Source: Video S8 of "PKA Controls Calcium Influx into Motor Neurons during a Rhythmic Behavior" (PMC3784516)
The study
The authors ask how cAMP signalling acts in the GABAergic neurons AVL and DVB during the C. elegans defecation motor program, a rhythm of posterior body wall contraction (pBoc), anterior contraction and enteric muscle contraction (Exp, expulsion of gut contents). They use mutants, transgenes and live calcium imaging.

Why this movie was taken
It tests a null mutant, unc-2(lj1), lacking the alpha1 subunit of a P/Q-type voltage-gated calcium channel. The young adult also carries unc-13(s69), which nearly paralyses it for imaging, and vjIs58, which expresses the calcium sensor GCaMP3 (green, brighter when calcium rises) in AVL and DVB. DVB is in the tail region and contacts the enteric muscles. Single-panel view of the tail, 40x oil objective, GFP filter, 4 frames per second; the excerpt lasts about 15 s around one defecation cycle. The printed clock runs from 00:03:02.805 to 00:03:17.798. No scale bar; no structure is labelled.

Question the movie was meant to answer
Does GCaMP3 fluorescence in DVB change during a defecation cycle in this mutant, and if so when, where and how strongly, and what visible movements of the tail occur?

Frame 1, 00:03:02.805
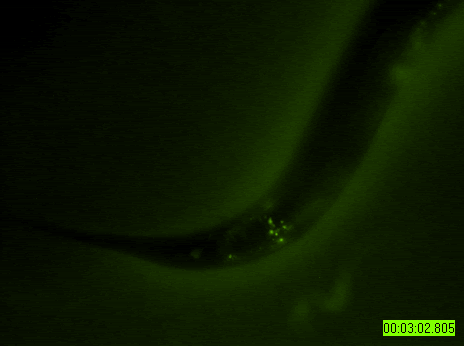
The worm is between visible motor steps, and no neuron in its tail shows strong GCaMP3 signal. In C. elegans, a calcium rhythm in the intestine sets the defecation cycle, roughly every 50 s. Each intestinal calcium rise first drives pBoc; the gut then releases the peptide NLP-40, which activates the receptor AEX-2 on AVL and DVB and, through Gs and cAMP, promotes a calcium spike a few seconds later. In other work, the GABA these neurons release excites the enteric muscles through the cation channel EXP-1, producing expulsion. Loss of unc-13 cripples synaptic vesicle release but should leave peptide signalling largely working, so the gut can still call on DVB. Removing UNC-2 asks whether this channel carries, or is needed for, DVB's calcium influx.

Here the tail lies extended and gently curved, tapering to its tip. A dim, rounded spot toward the tip, behind a cluster of bright granules, is probably the DVB cell body, with GCaMP3 near its resting level, though nothing labels it. The granules themselves are probably autofluorescent gut granules at the posterior end of the intestine; they shine whatever calcium does, so they serve better as markers of tissue movement than of neuronal activity.

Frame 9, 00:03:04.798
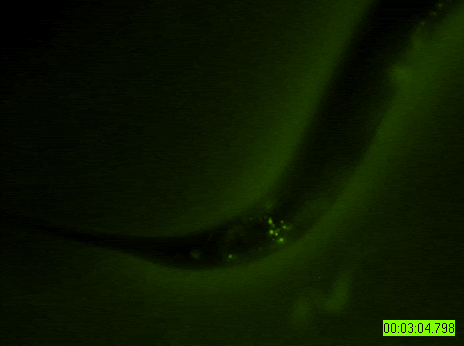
The defecation circuit stays at rest for these two seconds: the probable DVB cell body remains as dim as before, so no calcium rise detectable with GCaMP3 has occurred there. The body wall muscles are quiet too, because the gut granules keep their places and spacing and the tail keeps its length and curve, whereas pBoc would pull the posterior gut and tail together.

This silence says nothing yet about UNC-2. In animals with the channel, DVB also stays quiet until a few seconds after pBoc, when the intestinal signal reaches it, so a neuron at baseline before pBoc is expected whether or not UNC-2 is needed. What the interval does provide is a steady baseline, with the tissue still and in unchanged focus, against which a later brightening of DVB can be judged.

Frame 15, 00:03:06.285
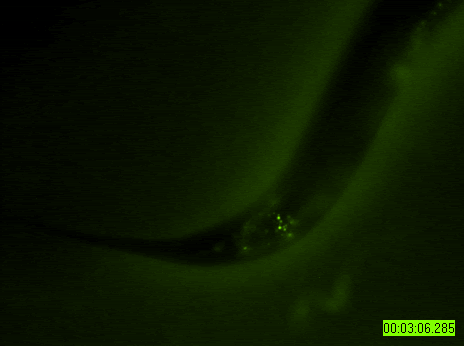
The posterior body wall muscles now begin to contract, most likely the onset of pBoc. The tail stays still until about 00:03:05.5, begins to shift by 00:03:05.8, then shortens more quickly. The probable DVB cell body travels farthest toward the head, the small granule ahead of it moves less, and the main gut granule cluster least, so the tissue is compressed along its length rather than simply carried along.

In other work, pBoc needs no neurons: the calcium-activated intestine releases protons through the exchanger PBO-4, and these open PBO-5/PBO-6 channels on the muscle. That would explain why a nearly paralysed unc-13 animal still contracts, and it suggests the gut pacemaker runs without UNC-2.

The probable DVB soma stays dim as it moves, with no calcium rise detectable. The slightly clearer gut outline probably reflects tissue shifting in focus. DVB's silence is still uninformative, since its spike normally follows pBoc by a few seconds.

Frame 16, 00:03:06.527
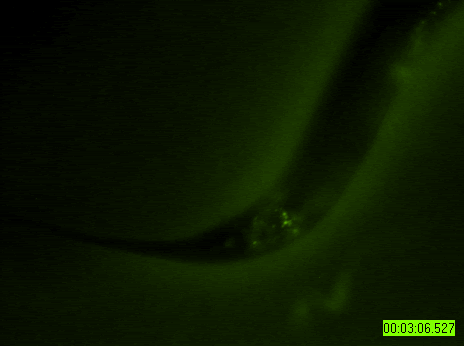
The posterior body wall muscles keep shortening, so pBoc is still building about a second after it began. In a quarter of a second, the probable DVB cell body and the small granule just ahead of it move toward the head by nearly the same amount, while the main granule cluster moves only about half as far. The tissue is therefore now squeezed mainly across the posterior end of the gut, between that granule and the cluster, with DVB carried along almost passively. This graded pull fits muscle contraction better than drift of the whole animal, and supports the view that the gut-to-muscle signal does not need UNC-2.

The probable DVB soma stays dim, with no GCaMP3 rise detectable. The gut granules look softer and less bright, most likely from motion or a focus shift, which could also hide a very small neuronal change. It is still early for DVB's usual spike, so its silence does not yet test UNC-2.

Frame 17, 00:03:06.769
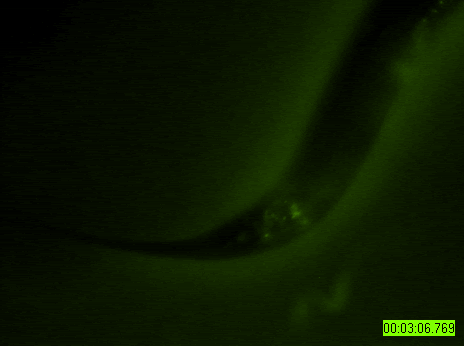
The posterior body wall muscles are still shortening, so pBoc continues to build, but the site of compression has changed. The probable DVB cell body, the small granule ahead of it and the main gut granule cluster now all move toward the head by nearly the same distance, and their spacing hardly changes. Granules much farther forward along the body barely shift. The shortening therefore now lies mostly ahead of the cluster, while the tail and the end of the gut are drawn forward as a unit along the body's curve. This probably means that more anterior muscle within the pBoc region is now doing the pulling, or that the hindmost tissue has reached its limit of compression; the frames cannot separate these.

The probable DVB soma remains dim, and if anything fainter. The granules blur too, so motion or focus probably accounts for this. No GCaMP3 rise accompanies the contraction, as expected this early, so UNC-2 remains untested.

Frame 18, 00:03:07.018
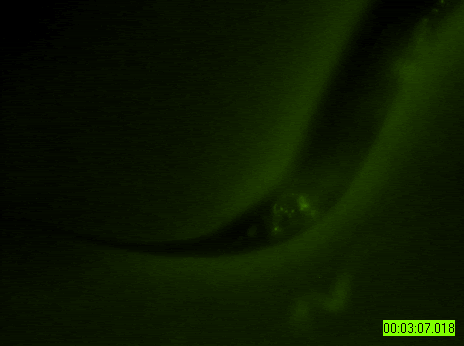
The posterior body wall muscles are still shortening about a second and a half after pBoc began, and no relaxation has started. As in the previous quarter second, the probable DVB cell body, the small granule ahead of it and the main gut granule cluster travel toward the head by nearly equal amounts, while granules far forward barely move. The hind end of the gut and the tail are thus still drawn forward as a unit, with the shortening taken up ahead of the cluster. This sustained pull supports the view that gut-to-muscle signalling persists without UNC-2.

The probable DVB soma now stands out a little more clearly, as a rounded, dim body. The neighbouring granules, which should not report calcium, sharpen at the same time, so better focus is the likelier cause than a GCaMP3 rise. DVB therefore appears still at rest, and the window in which its spike would be expected has yet to come.

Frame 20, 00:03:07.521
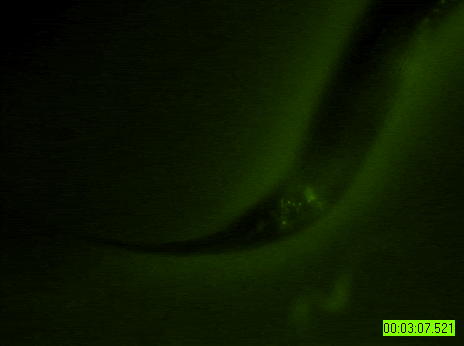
The posterior body wall muscles are still shortening about two seconds after pBoc began, but the contraction is losing speed and is probably nearing its peak. The probable DVB cell body, the small granule ahead of it and the main gut granule cluster move toward the head together, keeping their spacing. They cover roughly twice as much ground in the first quarter second as in the second, and nothing has yet moved back. The slowing may mean that muscle force is now balanced by the stretched cuticle and internal pressure, or that the proton signal from the gut is waning; the frames cannot tell these apart.

The probable DVB soma becomes fainter and less rounded by the end, while several gut puncta stay fairly sharp. A small rotation or depth shift of the tail probably explains this better than falling calcium. No GCaMP3 rise is detectable, and the expected spike window is only now approaching, so UNC-2's role remains open.

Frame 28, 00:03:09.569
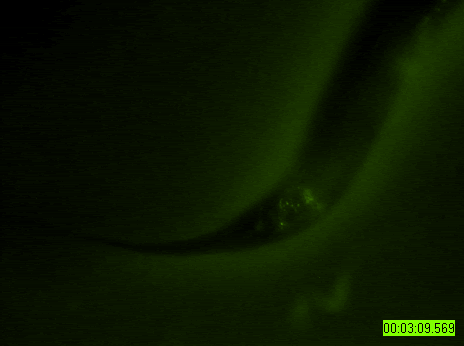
The posterior body wall muscles stop shortening and hold, so pBoc reaches its plateau about two seconds after onset and begins to let go only at the end. The probable DVB cell body, the granule ahead of it and the main cluster creep slightly toward the head until about 00:03:07.8, then stay nearly still for a second. By 00:03:09.3 to 00:03:09.6 they slip a little back toward the tail together. This small return is probably early relaxation, as the proton drive from the gut fades and the stretched cuticle recoils.

The probable DVB soma stays dim throughout, and its thin process is barely visible. This silence is still expected: in comparable recordings of animals that carry UNC-2, DVB spikes about five to six seconds after pBoc begins, and less than four have passed here. Those spikes also appear in the process, at DVB's synaptic region, far more clearly than in the soma, so the process is the place to watch. The hind end of the gut shows no abrupt twitch, so no expulsion is visible.

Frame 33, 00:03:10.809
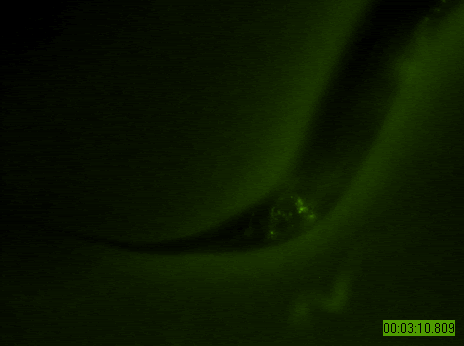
The posterior body wall muscles are now clearly relaxing, so pBoc is ending about four to five seconds after it began. The probable DVB cell body, the small granule ahead of it and the main gut granule cluster slide back toward the tail together, slowly at first and faster by the end. Their spacing changes little, so the hind gut and tail are returning as a unit, as they were drawn forward. This confirms the relaxation suspected in the previous note. Probably the muscle's proton-gated channels are closing as the gut's acid signal fades, letting the stretched cuticle and internal pressure re-extend the tail.

The probable DVB soma stays dim while the gut granules sharpen, most likely because they move into better focus. Its process is only faintly visible and does not yet stand out from its resting level, so no GCaMP3 spike is detectable. The interval ends just as the spike would be due in animals with UNC-2, so this silence does not test the channel. The smooth return shows no separate twitch of the hind gut, so no enteric muscle contraction is visible.

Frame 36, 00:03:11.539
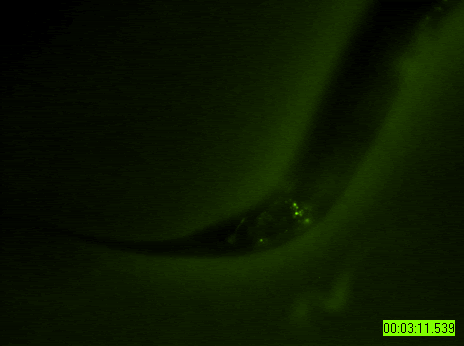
DVB now responds, weakly and in its process: the thin neurite running from the probable DVB soma across the tail brightens abruptly from about 00:03:11.1 and is near its peak by 00:03:11.5, most strongly in a stretch far from the soma. This comes about five and a half seconds after pBoc began, when DVB's synaptic region spikes in animals with UNC-2, so it most likely reports calcium entering the synaptic region as the gut's signal arrives. The gut granules sharpen over the same half second, so better focus contributes to the apparent rise. The soma gains only a little and stays below its resting brightness, as expected if calcium enters mainly in the process. The response also strengthens the cell's identification as DVB.

The posterior body wall muscles relax further and the hind end re-extends. The return is graded: the soma moves farthest toward the tail tip and speeds up, the small granule less, and the main gut cluster least, so the compressed tissue stretches out in the reverse of early pBoc. No separate hindgut twitch accompanies the calcium rise, so this response has not yet produced a visible expulsion.

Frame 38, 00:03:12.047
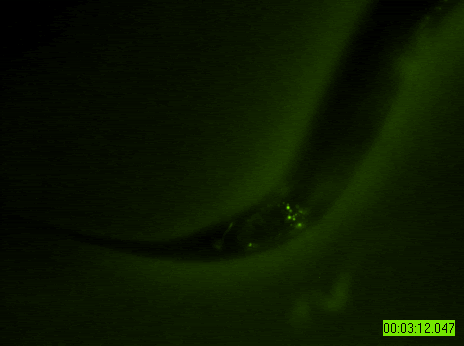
DVB's weak calcium response holds near its peak about six and a half seconds after pBoc began. Its process stays roughly three times brighter in its distal stretch than before pBoc, while the soma remains below its resting brightness. The gut granules are now about as sharp as in the resting tail, where the process was barely visible, so focus alone does not explain the signal. In another recording of apparently this same animal, the same stretch of DVB brightened about twice as much and gut contents were expelled. UNC-2 is therefore not required for DVB to spike, and the weak rise here marks a cycle in which the response fell short.

The posterior body wall muscles go on relaxing and the hind end keeps re-extending at a nearly constant speed. The probable DVB cell body again moves farthest toward the tail tip, the small granule slightly less, and the main gut cluster only about half as far, so most of the lengthening lies across the hind gut that was squeezed early in pBoc. No sudden hindgut twitch interrupts this smooth return, so the enteric muscles do not visibly contract.

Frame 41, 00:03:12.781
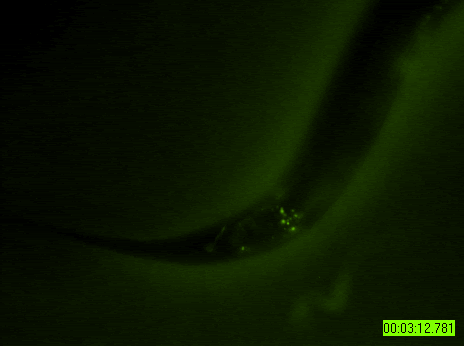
DVB's calcium stays modestly raised in its process about seven seconds after pBoc began, with the distal stretch still brightest and little change over this interval. The soma's outline is slightly clearer, but it does not brighten beyond its resting level. The gut granules hold their sharpness, which again favours calcium over focus as the cause of the bright process. A spike this weak has probably released too little GABA to drive the enteric muscles, although the muscle's own response cannot be seen.

The posterior body wall muscles have probably given up most of their pBoc force, because re-extension of the hind end continues but slows. The probable DVB cell body, the small granule ahead of it and the main gut cluster all slide toward the tail tip, covering the most ground in the first quarter second and roughly half as much in each of the next two. The cluster nearly keeps pace, so little further stretching occurs across the hind gut. The steady deceleration, without a jerk or reversal, gives no sign of expulsion.

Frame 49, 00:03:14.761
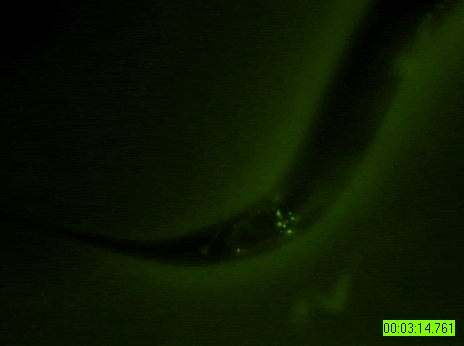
DVB's calcium response now decays: its process, still bright at the start, loses about half of its extra signal by about 00:03:14 and is only a little above its resting level at 00:03:14.8. The gut granules and the soma stay as sharp and bright as before while it fades, and for the last second the tissue hardly moves, so calcium being cleared from the synaptic region explains the change better than focus. The decay takes about two seconds, somewhat slower than after the strong spike in the other recording of this animal.

The posterior body wall muscles have finished relaxing, and the hind end comes to rest about eight seconds after pBoc began. The probable DVB cell body, the small granule ahead of it and the main gut cluster creep a little farther toward the tail tip until about 00:03:13.8, then hold position and spacing. Elastic recoil has probably run out, with cuticle tension and internal pressure back in balance.

No hindgut twitch appears, so this cycle joins a clear pBoc to a weak DVB response and no visible expulsion. The mutation affects every cell, so the movie cannot tell whether the weakness arises in DVB itself, in AVL or in their input.

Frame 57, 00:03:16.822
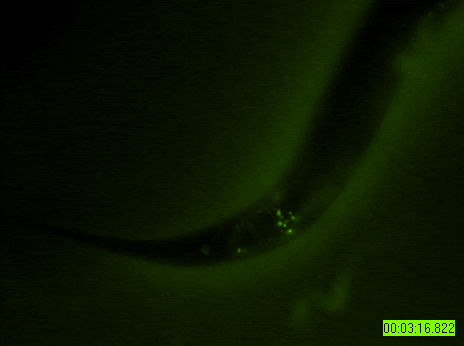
The defecation circuit is back at rest, and the body wall muscles neither contract again nor relax further. The main gut granule cluster holds its place, and the small granule and probable DVB cell body shift toward the head by no more than a slight settling.

DVB's process continues to fade and is nearly lost from view by the end, about eleven seconds after pBoc began, so the calcium that entered its synaptic region has returned to about its resting level. The soma shows no rise of its own. No second rise follows the weak response, and no hindgut twitch occurs.

The cycle therefore ran to its end without visible expulsion. The unc-13 background does not explain this, because animals carrying unc-13(s69) alone still expel normally. The weak DVB response is the likelier cause. This animal's sensor can report a strong spike, as it apparently did in an earlier cycle, so the weakness here is not a failure of GCaMP3.

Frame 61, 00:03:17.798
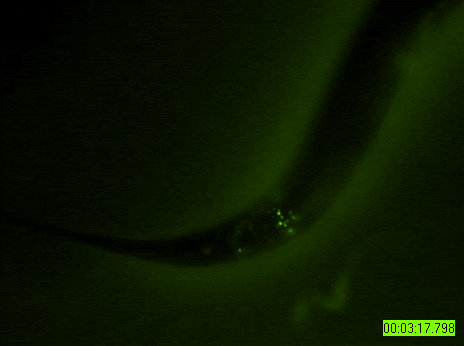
The defecation circuit remains at rest about twelve seconds after pBoc began. The probable DVB cell body, the small granule ahead of it and the main gut cluster hold their positions, so neither body wall nor enteric muscle visibly contracts.

The probable DVB soma fades by about 00:03:17.3 as its thin process reappears faintly, the reverse of the previous interval. Some gut granules sharpen while another blurs at the same moment, so the soma and process probably lie at different depths and focus has shifted between them. The process stays far below its level at the response's peak, so this is not a second calcium spike.

This cycle thus ends with a clear pBoc, a weak and late-decaying calcium rise confined to DVB's process, and no visible expulsion. Without UNC-2, some calcium still enters DVB, so another channel must carry it or release must come from internal stores; in this cycle it was probably too little to recruit the enteric muscles. That fits UNC-2 making DVB's response strong and reliable rather than being strictly required for it.

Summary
In C. elegans, a calcium rhythm in the intestine times defecation. Protons released by the gut contract posterior body wall muscle (pBoc), and the peptide NLP-40 then activates DVB through AEX-2 (PMC9374441, PMC5295609), Gs and cAMP. DVB's GABA excites the enteric muscles. In comparable recordings of animals with UNC-2, DVB's synaptic region spikes about five to six seconds after pBoc begins.

Here the tail rested until about 00:03:05.5. The posterior muscles then shortened, first squeezing the hind gut and then drawing it and the tail forward together. Contraction slowed from about 00:03:07.3 and held from about 00:03:07.8. Relaxation began near 00:03:09.3, and the tail re-extended until about 00:03:13.8. During re-extension, DVB's process brightened weakly, from about 00:03:11.1, and faded over the following seconds. No hindgut twitch or expulsion appeared. The gut-to-muscle step therefore works without UNC-2, and DVB still responds, but feebly in this cycle. The movie cannot show in which cell UNC-2 acts.

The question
Yes, weakly. GCaMP3 rises in the thin process of the probable DVB, most strongly in a stretch far from the soma that is probably its synaptic region. The rise begins about 00:03:11.1, some five and a half seconds after pBoc onset, stays near its peak from about 00:03:11.5 to 00:03:12.8, loses half its gain by about 00:03:14 and is gone by about 00:03:16.5. At its peak the distal stretch stands out from its surroundings roughly three times as much as at rest. The soma shows no clear rise of its own. Focus changes as the tail moves, but the gut granules are equally sharp in the resting tail, where the process is barely visible, so focus alone does not explain the signal. In another recording of apparently the same animal, the process gained roughly twice as much and gut contents were expelled. The visible movement here is one pBoc and its relaxation, without expulsion; unc-13(s69) alone does not abolish expulsion. Anterior contraction lies outside the view. The contrast between the two cycles suggests that without UNC-2 DVB's response is unreliable in strength rather than absent. One weak cycle cannot measure how often it fails.

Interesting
1. The weak rise without expulsion, against a strong rise with expulsion in apparently the same animal, suggests that DVB must exceed a calcium threshold to drive the enteric muscles. Confidence in the difference is high, in a threshold moderate. Plotting DVB peak calcium against expulsion over many cycles, with and without UNC-2, would test it.

2. The weakness may begin outside DVB. In other work, AVL's action potentials are smaller without UNC-2, and AVL helps to fire DVB through the gap junction INX-1 (PMC9120479). Confidence is low, since AVL's cell body is out of view. Imaging AVL and DVB together while restoring UNC-2 in one or the other would separate the two. The remaining calcium could enter through the L-type channel EGL-19, which reducing egl-19 in the same background would test.

3. The hind end finishes slightly toward the head of where it began, but its internal spacing is fully restored and granules much farther forward are displaced by a similar amount. The animal has therefore probably slid as a whole, perhaps pulled by contraction farther forward, and the hind gut keeps little residual tension. Confidence in the shared displacement is high, in its cause low. Imaging the whole animal through several cycles would test it.

